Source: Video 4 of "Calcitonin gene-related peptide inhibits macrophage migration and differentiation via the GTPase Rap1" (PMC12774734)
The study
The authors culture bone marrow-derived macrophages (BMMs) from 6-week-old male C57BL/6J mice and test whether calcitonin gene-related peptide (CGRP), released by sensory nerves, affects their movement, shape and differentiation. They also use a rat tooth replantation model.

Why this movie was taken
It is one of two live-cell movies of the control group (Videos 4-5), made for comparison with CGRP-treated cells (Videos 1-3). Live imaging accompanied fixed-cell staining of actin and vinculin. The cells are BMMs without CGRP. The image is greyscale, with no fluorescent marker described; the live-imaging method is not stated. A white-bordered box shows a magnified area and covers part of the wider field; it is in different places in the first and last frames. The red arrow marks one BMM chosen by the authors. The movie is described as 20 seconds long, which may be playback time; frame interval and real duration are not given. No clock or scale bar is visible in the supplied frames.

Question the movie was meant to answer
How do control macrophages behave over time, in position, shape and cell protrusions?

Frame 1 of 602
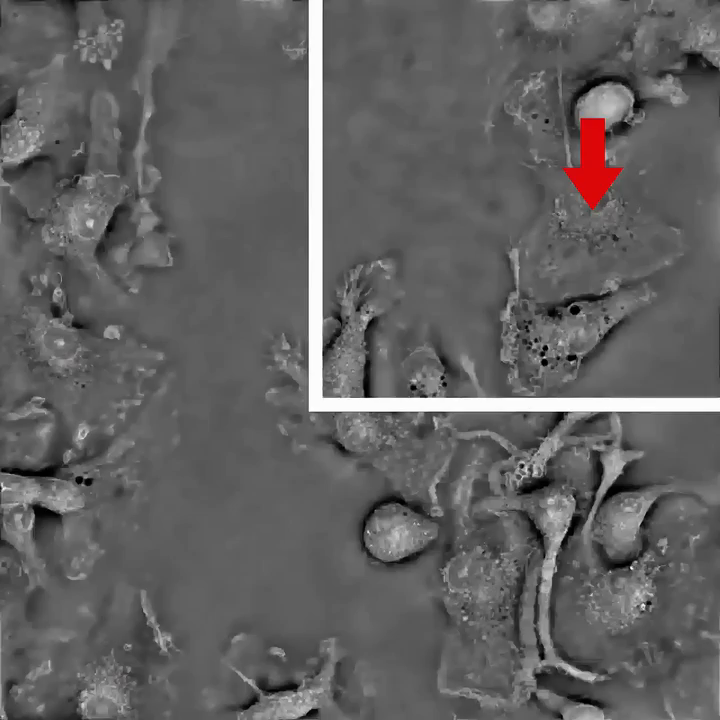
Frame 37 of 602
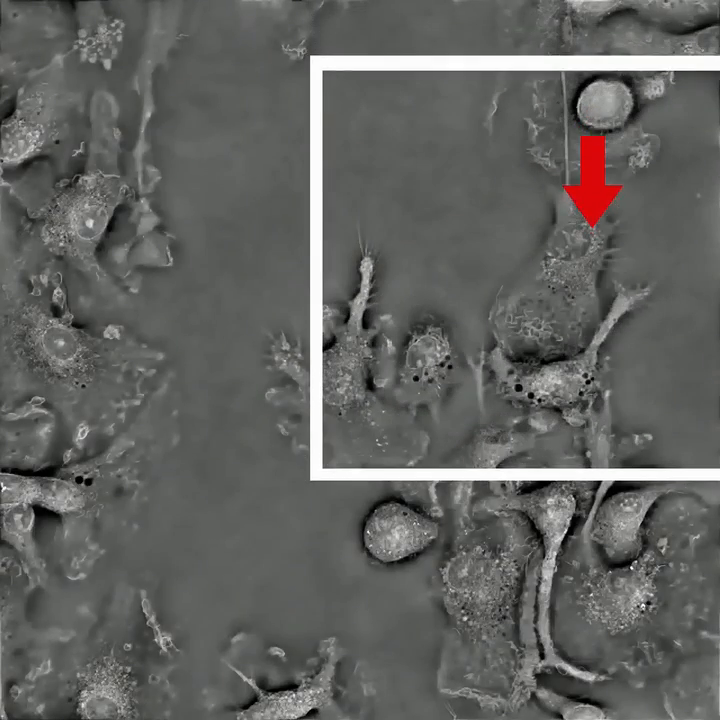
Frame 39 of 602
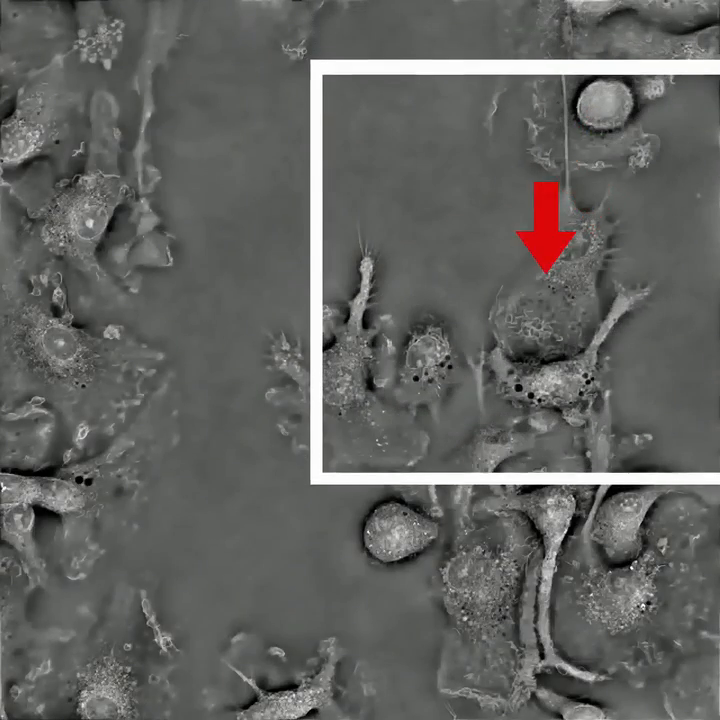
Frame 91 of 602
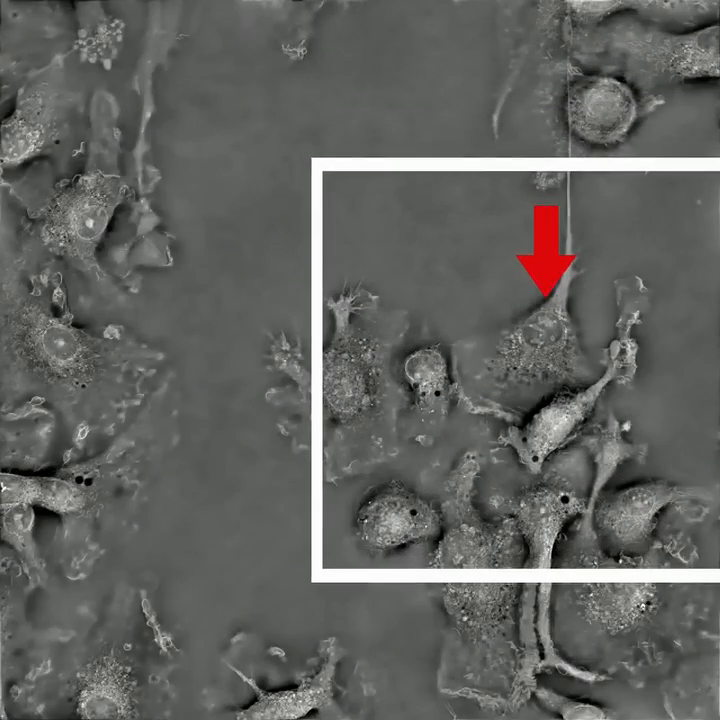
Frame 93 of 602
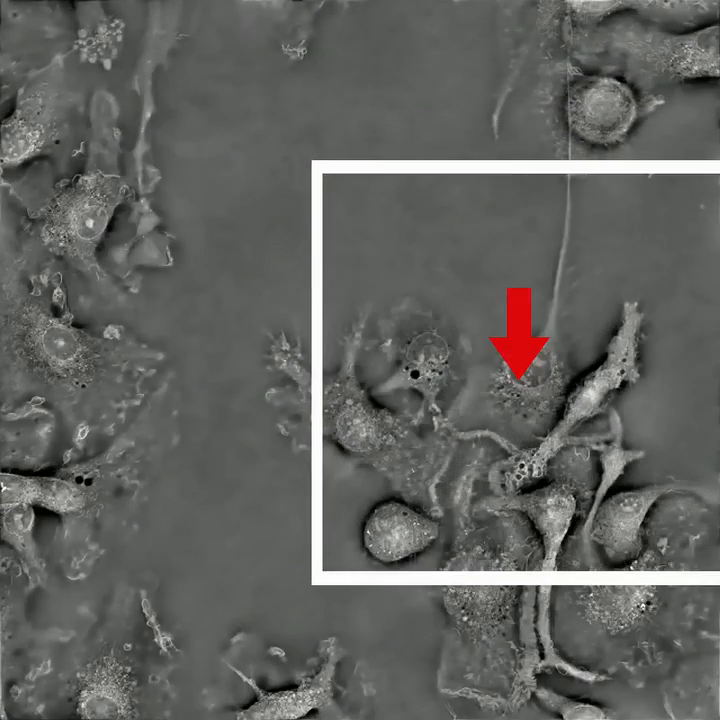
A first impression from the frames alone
Dark bodies stay on the same side of the nucleus while the protrusions keep changing direction. Seen: in nearly every image where the nucleus is visible, the dark bodies lie on the same side of it, toward the lower cell group. They are sideways or scattered only briefly, around 267-331. Meanwhile the cell spreads, frills, points, compacts and re-extends in different directions, with little travel. Inference: this cell may keep a stable internal axis (centrosome, Golgi, endolysosomal cluster) that is not coupled to where actin protrudes. A non-travelling cell would then lack front-to-organelle alignment rather than lack protrusion. The arrowed cell differs: when it crawls, its vesicles sit between nucleus and front. The earlier notes report the reshaping but not this constant axis.

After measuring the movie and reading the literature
Organelles hold one side while protrusions wander
In one macrophage that barely travels, the dark vacuoles and granules lie on the same side of the nucleus in 16 to 17 of 19 readable images while the cell edge pushes out in changing directions, and granules hold one side in one stay-in-place macrophage of another movie.

One macrophage that stays put keeps its organelles on one side of the nucleus while its edge keeps changing. What the movie cannot test comes first: no organelle is labelled, the interval is unstated, and there are too few cells to say why any cell travels. It holds only 20 separate images, each shown for about 30 frames through a window sliding over a frozen view.

The small vacuolated cell is readable in 19. At a medium threshold 93% of 96 dark bodies lie below the nuclear centre (R 0.83 in 17 images), and their mean is within 60 degrees of the overall direction in 16 of 19 images. Perinuclear texture, a second measure, agrees in 17 of 19 (R 0.74, as low as 0.51 when outlines are jittered). The main excursion is T8-T9 (frames 213-271), earlier than the first reader thought. Bodies differ between images, so a place persists, not a set of vacuoles.

Protrusions, read by eye in 15 images, scatter more (R 0.34). On average they neither follow nor oppose the organelles (mean cosine -0.04), but three early images agree and a permutation test leans toward coupling (p 0.12). Independence is therefore not shown.

In Video 2 a CGRP-treated cell keeps its granules on one side in 20 of 20 images (R 0.92), so this is not special to controls. All four tracked cells average into the lower half of the image, which counts against me on shading; but cells in other movies carry discrete bodies above or left of the nucleus.

The reader's contrast with travelling cells is weak. The arrowed cell seems to swing its cluster ahead of its nucleus, by eye, yet texture disagrees at T16-T18. The upper-left cell moves about 140 pixels up and back and still keeps its side in 9 of 11 images. A held axis is not confined to staying cells.

The ordinary explanation is the juxtanuclear cluster at the centrosome and Golgi. That identity is inferred, and cell thickness could contribute.

The paper, as far as read, does not report this: its polarity is an axis ratio in fixed cells; Figures 1, 3-7 and mmc4.pdf were not opened. The principle is known: in RPE1 cells the nucleus-Golgi axis aligns when cells move effectively but does not predict escape direction. Seven searches found no label-free macrophage example. The observation is real; the finding is a modest new case of a known kind.

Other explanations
1. Optical shading or a shared apparent direction (8%). For: the mean texture direction is in the lower half for all four tracked cells (-99, -94, -145, -114 deg). Against: by eye, single cells in other movies carry bodies above (Video 1), left and lower left (Video 3), and lower left or below (Video 5), and the arrowed cell's cluster lies above the nucleus at T16-T17. Discrete bodies, not just brightness, show the bias.
2. Different cells at the jumps (5%). Against: median step 11.5 px for a nucleus about 40 px wide and no second small vacuolated cell beside it. T7 to T8 (about 40 px) is the doubtful link, and the axis also departs at T8.
3. The axis points at the neighbouring cell group (10%). For: the group lies below early on. Against, by eye: neighbours rearrange by T12-T20 and the axis does not follow.
4. Geometry: the nucleus sits eccentrically and organelles fill the thick side (20%, overlaps the best reading). For: the body is elongated down or lower left at T3 and T12. Against: at T5, T14, T15 thin cytoplasm lies on several sides and the bodies are still below. Not excluded.
5. Bodies gather where they form, with one-sided ruffling (7%). For: T4-T6 agree. Against: ruffles seen above, left and right (T8, T11, T12, T14-T19). Unseen intervals leave it open.

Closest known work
NEAREST, opened at matching passages: PMC8963884 (eLife 2022, RPE1 cells). The nucleus-Golgi axis aligns with movement (-10 +/- 33 deg, 17 cells), its initial orientation does not predict the escape direction, and after nocodazole cells protrude but move less persistently. Same: an internal axis separable from protrusion, with alignment tied to effective travel. Differs, and what is left as new: a label-free macrophage example, two cells that hold the organelle side while staying in place.
PMC3261183 (opened at matching passages): persistence of directional protrusions in BMMs and RAW macrophages; the passages returned concern protrusion, not organelle position.
Abstracts or openings only: PMC9179490 (centrosome and nucleus in migrating Dictyostelium), PMC12307229 (leukocytes place nucleus behind centrosome and organelles in dense environments), PMC2726762 and PMC8203412 (macropinosomes and Rab10 tubules in RAW264 macrophages, the latter moving to the perinuclear Golgi region: explains clustering, not the fixed side).

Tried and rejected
Treating the 602 frames as time points: only 20 images exist. Automatic nucleus fit alone: missed the envelope in several images, so outlines were corrected by hand. Difference-of-Gaussian spots: picked up halos, replaced by Hessian blobs at three thresholds. Organelle vector against nuclear step: mean cos 0.18 over 17 steps, no clear relation. Texture on the arrowed cell: unreliable at T2 and T16-T18, where it disagrees with a check, so its turning rests on eye reading. Calling the upper-left cell slow: dropped, its path is 334 px. A first combined script returned no output, replaced by a check. Objective edge segmentation was not attempted because neighbours overlap the thin edge.

